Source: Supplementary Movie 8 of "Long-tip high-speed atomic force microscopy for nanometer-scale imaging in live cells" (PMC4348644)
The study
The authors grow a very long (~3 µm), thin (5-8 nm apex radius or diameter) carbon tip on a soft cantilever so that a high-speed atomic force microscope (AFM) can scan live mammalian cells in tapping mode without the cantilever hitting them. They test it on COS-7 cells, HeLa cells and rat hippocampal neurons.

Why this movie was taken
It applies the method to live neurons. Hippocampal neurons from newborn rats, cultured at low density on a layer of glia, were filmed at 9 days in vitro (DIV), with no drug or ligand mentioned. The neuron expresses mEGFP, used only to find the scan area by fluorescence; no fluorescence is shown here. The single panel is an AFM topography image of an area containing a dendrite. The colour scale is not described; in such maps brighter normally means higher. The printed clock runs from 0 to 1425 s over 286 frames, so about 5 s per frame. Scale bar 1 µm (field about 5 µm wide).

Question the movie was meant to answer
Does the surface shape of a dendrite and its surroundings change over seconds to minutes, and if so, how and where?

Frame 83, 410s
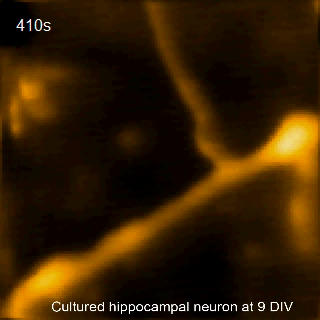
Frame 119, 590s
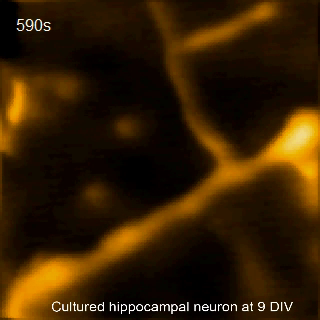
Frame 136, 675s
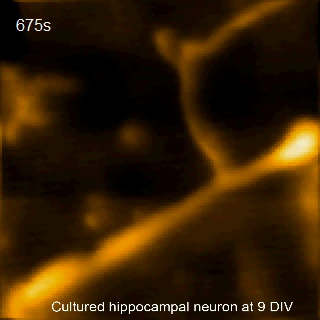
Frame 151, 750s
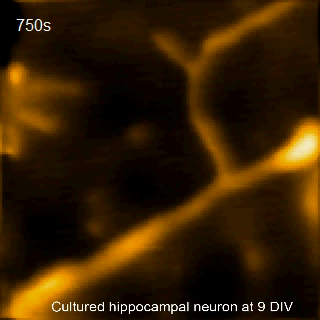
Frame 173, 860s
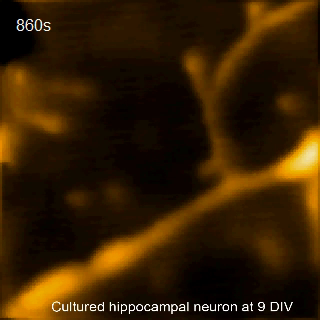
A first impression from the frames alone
Bulges and kinks travel inward along a filopodium that keeps its length. Seen: successive bulges and sharp kinks move toward the dendrite at 355-410 s while the stalk still extends out of the field, and more bulges move inward around 710-750 s, 770-785 s and 905-925 s. The notes estimate about 1-2.5 µm/min. A bulge reaching the lower stalk at 770-785 s sprouts a prong. Inference: this could be fast retrograde actin flow, packets of membrane, a helical buckling or twisting wave, or myosin-driven contraction. Established knowledge: filopodial cores can flow rearward and can twist and coil. The repetition and the arrival of a bulge before branching make it more than simple retraction.

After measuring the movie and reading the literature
Bumps travel inward along a thin dendrite protrusion
On one hair-like protrusion of one living neuron, small bumps and bends travelled toward the dendrite at about 1-2 micrometres per minute in three of five time windows tested, and one such bump formed as a side twig folded in and later gave rise to a new twig.

What caused the motion cannot be tested here: the neuron had no actin or membrane label and no drug, and the scan direction and force were not varied. The claim is also limited to one filopodium of one cell.

That filopodium, on a young cultured hippocampal neuron, was filmed by high-speed AFM every 5 s. I traced it in each frame, straightened it and plotted brightness and sideways displacement against time. Slanted tracks run toward the dendrite (frames). In 3 of 5 active windows (330-420, 675-800 and 860-960 s) the directional test shows inward motion with a clear inward speed peak. The other two weaken the general claim: 445-625 s is inward-biased but mostly near-stationary, and 175-295 s is not significant. Six of seven distinct tracks run at 17-34 nm/s, or 1-2 µm/min; the seventh, 8 nm/s, barely moved. An eighth track merged with another and is set aside. In the first episode kinks appear slower than bulges, so they may not share one speed.

The dendrite in the same frames and the quiet stalk show no direction, which speaks against drift and general tip dragging. 'Keeps its length' is not confirmed, since the tip lies outside the field for most of the time.

The best clue is at 485-530 s: a side twig folds in, becomes a bulge, moves inward, and a new twig grows from it on the other side, later the main arm. This full sequence was seen once. At 765-795 s a bulge sprouted a prong without a traceable origin; at 880-935 s twigs collapsed into a loop and moving bulges without a later sprout. Five other tracked bulges showed neither. So twigs account for some bulges, and buckled segments probably for others.

Carriage on retrograde actin movement is my preferred reading. The speed is of the order of, though up to twice, the 14.7 nm/s HeLa flow in the paper. Against one uniform flow, the fork stays almost still for two minutes while bulges approach it, which a buckling or twist wave would explain more easily.

The paper reports only rapid extension and retraction; Fig. 5 displays the twigs growing but no travelling bulge or speed. The nearest paper opened, PMC9068697, already describes kinks and waves running down hippocampal growth-cone filopodia, and PMC8960877 buckling with inward actin transport. This is therefore a new case of a known kind. What is left is the speed of bulges on a dendritic filopodium and a single twig-bulge-twig event. It did not repeat in the two other neuron movies, where the comparison was weak.

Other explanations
1) Propagating buckling or twist wave of the actin core (about 0.3, may coexist). For: S-kinks with height maxima, a loop with a hole at frames 181-183; waves and helical buckles are published. It also explains features passing faster than the fork moves. Against: does not by itself explain a twig sprouting; handedness not measurable.
2) Membrane or cytoplasm packets carried inward (about 0.1). For: discrete bright bulges. Against: some emit twigs or come with bends. No label, so not excluded.
3) Tip dragging, drift or scan effect (about 0.05). For: every track has a downward component, along the apparent slow-scan axis; scan direction and force never varied. Against: dendrite in the same frames (0.027, null -0.043 to 0.036) and the quiet stalk (0.018) show no direction; cumulative registration drift is at most about 14 px in the movie; tracks occur on two differently oriented arms.
4) Independent bulges appearing in succession. Against: slanted tracks over 5-11 frames. For: some track steps jump by 0.3 µm, and the 325 s and 350 s tracks are stepwise, so this is not excluded for those two.

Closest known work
Nearest: PMC9068697 (opened, passages): rat hippocampal growth-cone filopodia show kinks and lateral shifts in the cofilin-rich base and a wave-like motion propagating down the base, driven by tip movement. Same: travelling bends in filopodia of hippocampal neurons. Left as new: on a dendritic filopodium, topographic bulges with speeds, and one bulge that came from a twig and made a twig (not seen in the passages read).
PMC8960877 (opened, passages): filopodia twist, coil and buckle; a bead moves inward with actin at 150 +/- 131 nm/s. Differs: mainly cell lines and pulled tethers, faster.
PMC2639383 (opened, passages): Arp2/3 spots in filopodia, lamellipodial activity affecting them. Differs: fibroblast spreading.
PMC2910478 (opened, passages): whole filopodia moving sideways; different.
PMC2771285 and PMC5651867 (abstracts only): actin retrograde flow in hippocampal spines; second filopodial extension in a new direction from the tip.

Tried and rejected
Skeleton fork tracking was noisy, with false branch points. The 350 s track merged into the 395 s track, so its slope is set aside. The 175-295 s window failed the directional test though bulges seem to move by eye in frames 39-44. The 13 DIV trace was dominated by fixed texture. Constant length could not be tested. Brightness stands in for height; absolute heights were not measured.

